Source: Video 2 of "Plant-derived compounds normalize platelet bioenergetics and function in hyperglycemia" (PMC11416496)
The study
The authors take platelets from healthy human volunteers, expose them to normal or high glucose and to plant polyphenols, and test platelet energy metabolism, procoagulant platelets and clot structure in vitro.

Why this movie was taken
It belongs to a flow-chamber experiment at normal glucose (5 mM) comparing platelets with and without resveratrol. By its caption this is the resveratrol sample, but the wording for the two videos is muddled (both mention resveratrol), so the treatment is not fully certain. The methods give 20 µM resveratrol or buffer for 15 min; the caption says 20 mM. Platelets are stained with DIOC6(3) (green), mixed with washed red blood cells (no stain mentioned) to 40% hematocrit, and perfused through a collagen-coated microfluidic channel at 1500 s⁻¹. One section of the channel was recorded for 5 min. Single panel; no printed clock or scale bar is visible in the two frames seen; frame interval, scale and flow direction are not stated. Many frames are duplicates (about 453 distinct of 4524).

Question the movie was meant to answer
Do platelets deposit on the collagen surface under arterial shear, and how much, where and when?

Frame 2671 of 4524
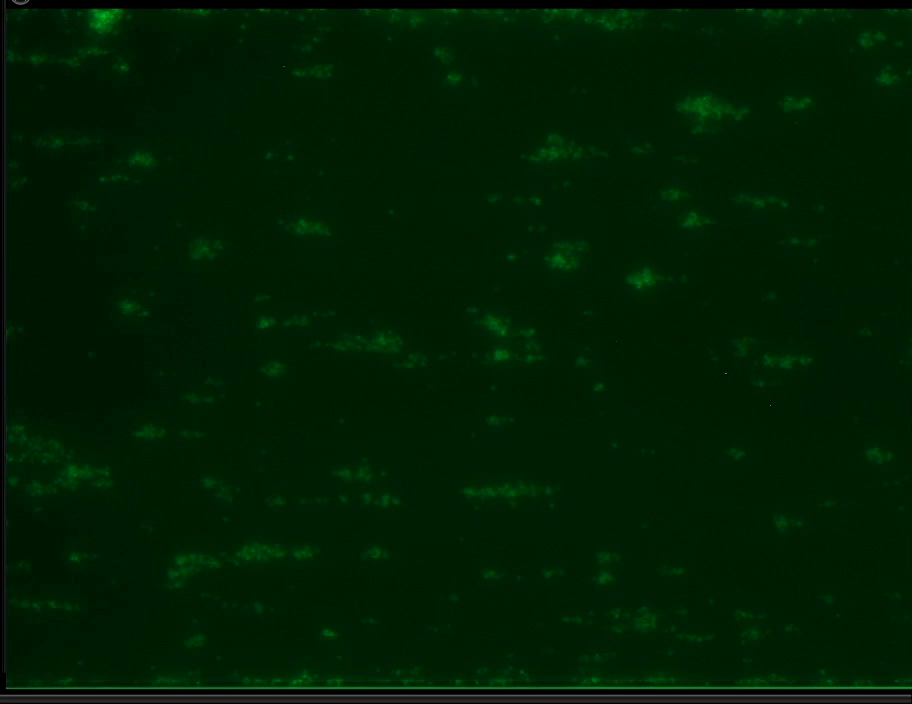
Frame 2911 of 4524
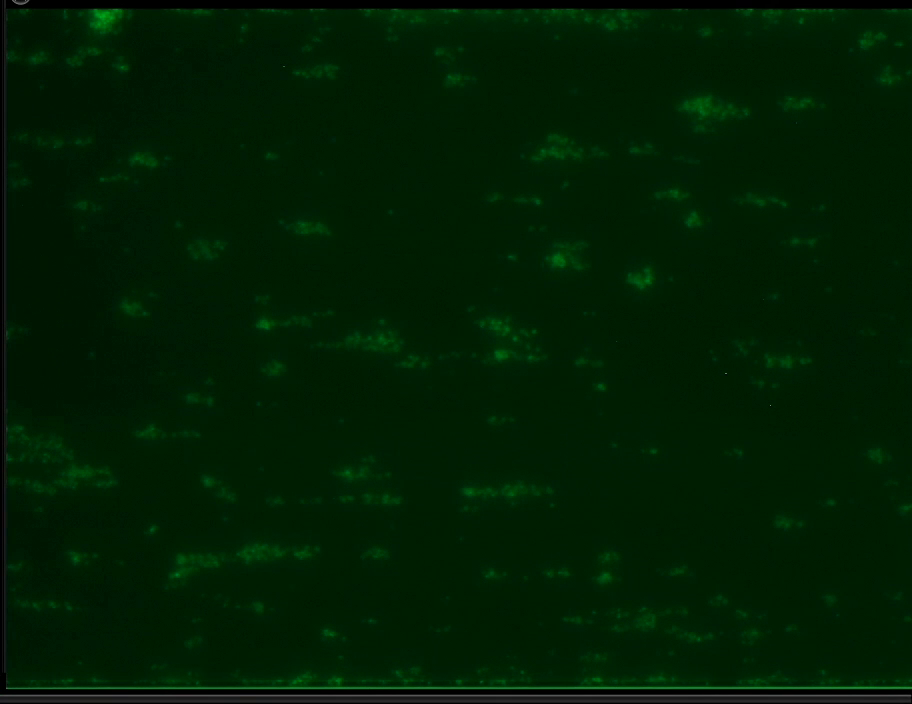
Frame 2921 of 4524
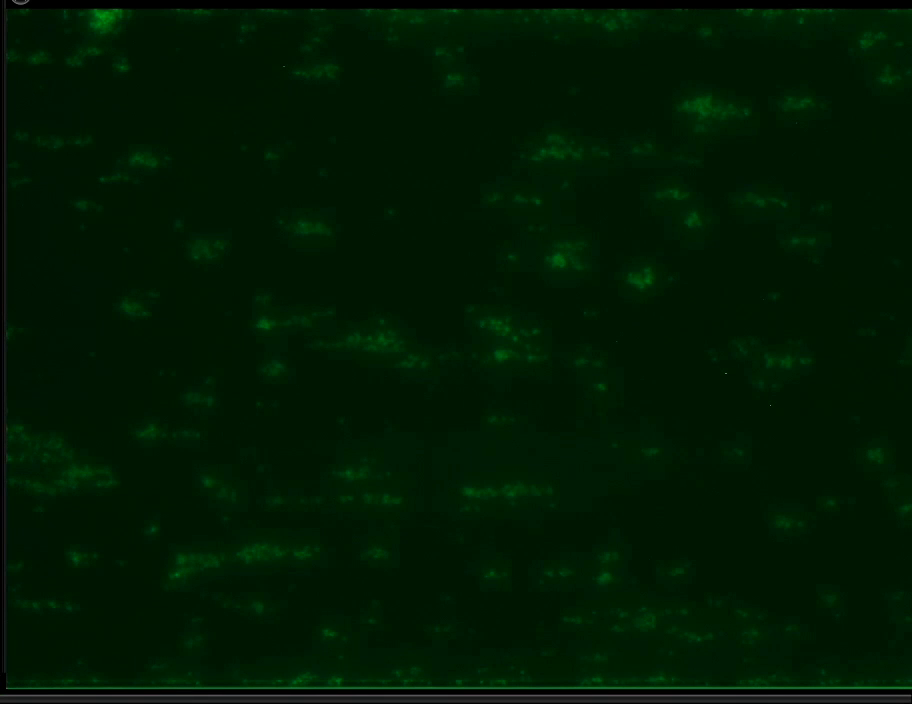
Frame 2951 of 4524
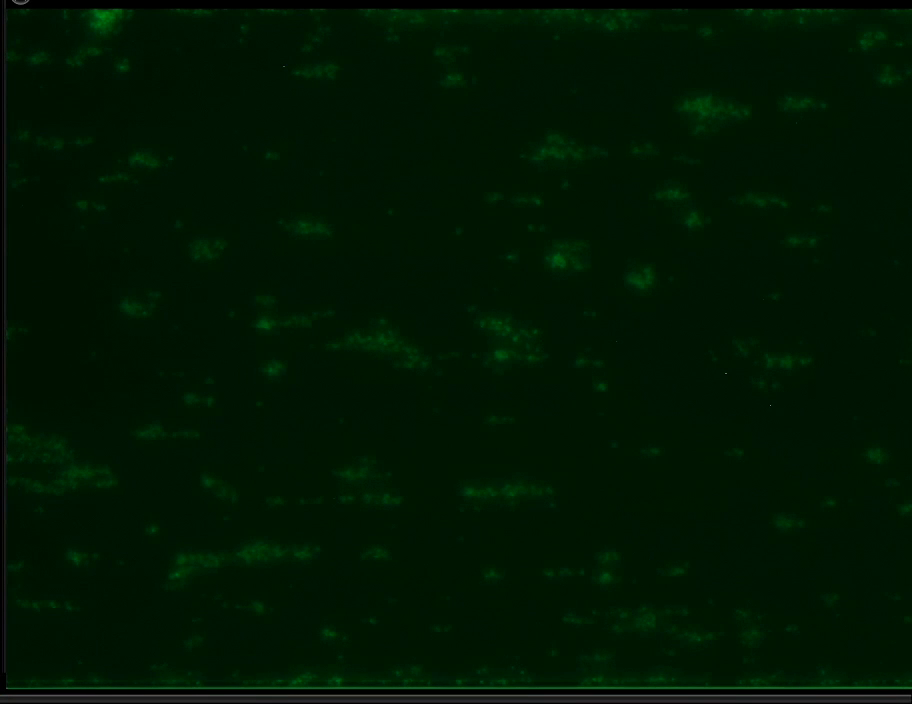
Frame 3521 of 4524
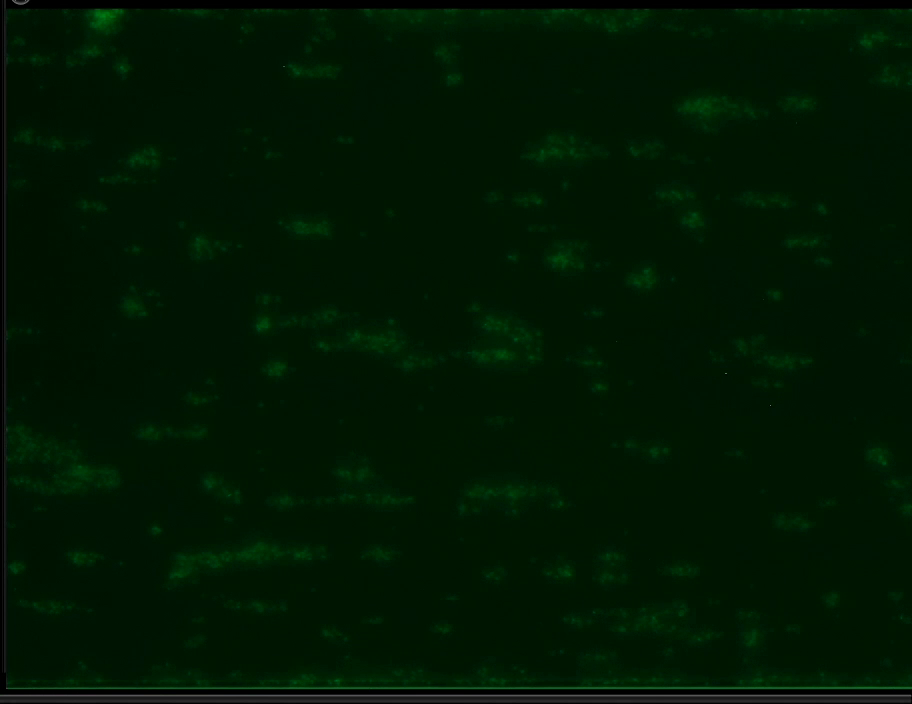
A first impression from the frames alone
The same narrow line across bare collagen is lost and refilled, as if the site keeps a memory. A broken line of single grains spans this gap from about frames 2583 to 2911, closes to a faint bridge near frame 3521, opens at its downstream end by frame 4091 and is nearly continuous again at frame 4521. Collagen on either side of the line stays largely bare. Repeated occupation of one narrow track suggests a durable adhesive line: a collagen fibre, a stretched von Willebrand factor strand, or membrane tethers and fibrinogen left by departed cells. The last option would mean that platelets condition the surface for later captures.

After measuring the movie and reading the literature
Platelets slide downstream along a narrow chain
A thin row of platelets between two clumps gained and lost single cells that slid downstream, but it was not clearly emptied and refilled on one track, so the movie gives no good evidence that the surface remembers earlier platelets.

What could not be tested comes first: the movie carries no label for collagen, von Willebrand factor or platelet remnants, so no mechanism of surface memory can be confirmed or excluded.

Platelets flowing over collagen form small clumps. The first reader saw a row of single grains bridging two clumps, thought it was lost and refilled on the same track, and suggested the surface remembers earlier platelets.

The row is real. The middle of the gap is bare until about frame 2400-2600, and strips above and below stay bare. The late loss is partly real: a bright grain leaves near frame 3900-4000. Two measures disagree on whether the place was emptied. Raw brightness never returns to bare level at any of five sites, while local contrast at that site falls to the level of the bare flank and recovers slightly at the end. Part of the remaining light may be halo. The visible refilling is mostly one grain creeping downstream on a track 8-10 pixels lower. An earlier loss and refill at frames 2633-2761 could be one neighbouring grain spreading. A brightness drop and a video compression edge sharpen the impression.

What do grains do? Of 424 tracks that move at least 6 pixels, 382 move right; in the control, 691 of 807. Bare spots just downstream of an occupied spot are captured in 143 of 6291 cases, against 35 of 6326 just upstream, and more rarely to the side. Narrow flow-aligned chains with bare flanks are therefore expected. Where the grains in this gap come from is not settled: only 3 of 13 tracks start at the upstream clump's edge, and the others are first seen farther along. A fibre beneath the row remains possible.

The reader's own test was run. Vacated places were refilled in 25 of 396 cases against 3.4% for matched bare places; in the control, 39 of 494 against 4.0%. Farther than 8 pixels from bright structures there was no excess here (2 of 139 against 1.7%), although an injected effect was recovered; the control gave 6 of 95 against 1.4%, weakly in favour. An earlier version was positive in only 6 of 20 settings. Returning cells, uneven collagen, imperfect matching and remnants all fit.

The paper reports only covered area at 5 minutes. Figure 5C shows the late state of this field, labelled resveratrol. Elongation of aggregates along flow is already in print (PMC7037340). My verdict: a real chain, some real loss, no demonstrated memory, and most likely ordinary flow-aligned growth.

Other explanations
1. A collagen fibre or other fixed adhesive line under this row (about 15%). For: 10 of 13 tracks first appear inside the narrow gap while the flanks stay bare. Against: the late brightening is on a track 8-10 px lower; untested without a collagen label. 2. Remnants of departed platelets prime the surface (about 4%). For: vacated sites are recaptured in 25/396 (6.3%) against 3.4% matched here and 39/494 (7.9%) against 4.0% in the control. Against: beyond 8 px from bright structures it is 2/139 (1.4%) against 1.7% here; an injected 10% effect was detected. The control at that distance is 6/95 against 1.4%, interval 0.001 to 0.113, so weakly in favour. Unstable under other settings. 3. The recapture excess is a wobbling or returning cell, or imperfect matching. Compatible, untested; here the excess is confined to within 8 px of bright structures (24/264 against 4.3%), but the control is less clear. 4. Display or codec artefact: explains the brightness step and part of the sharp edge, not the grains or their loss. 5. Stretched VWF strand: platelets and red cells are washed and no plasma addition is described, so plasma VWF should be scarce; platelet-released VWF is untested.

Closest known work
Nearest: PMC7037340 (opened, passages): aggregates on collagen elongate two-fold along the flow at 1100 and 1700 s-1, citing Colace et al. Same: flow-aligned deposits on collagen at arterial shear. Differs: whole blood and no per-site capture or loss. Left as new: only the per-site counts, which do not establish a mechanism. PMC13385270 (opened, passages): platelet tethers stay anchored to leukocytes or endothelium while the body detaches; a possible basis for priming, not tested on collagen. PMC12960359 (opened, passages): simulated attachment and detachment, translocation on VWF; no recapture test in passages read. PMC13365112 (opened, passages): platelet microparticles raise the number of adhesion sites; not remnants of departed cells. PMC4682839 (opened): search words gave no match. PMC5021522 (abstract only): platelets tether and translocate on VWF.

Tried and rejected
My first wording, that the gap fills from upstream, was dropped: only 3 of 13 tracks start at the upstream edge. The claim that the late opening did not happen was softened, because local contrast does fall to flank level. First recapture test (repeated counting, coarse matching) gave about two-fold excess. Deduplicated and bootstrapped by site, a positive interval appeared in 6 of 20 settings; isolated sites (2 or more cells from anything) gave mostly 0-2 recaptures, too few to test well. Pixel-level matching gave a positive excess at all gaps in both movies, though the lower bound is near 0 at gap 3 here; injected 5% and 10% effects raised the result as expected. Pairwise drift (8.7 px) was judged less reliable than direct registration (about 4 px). Searches found no direct test of priming by departed platelets on collagen.

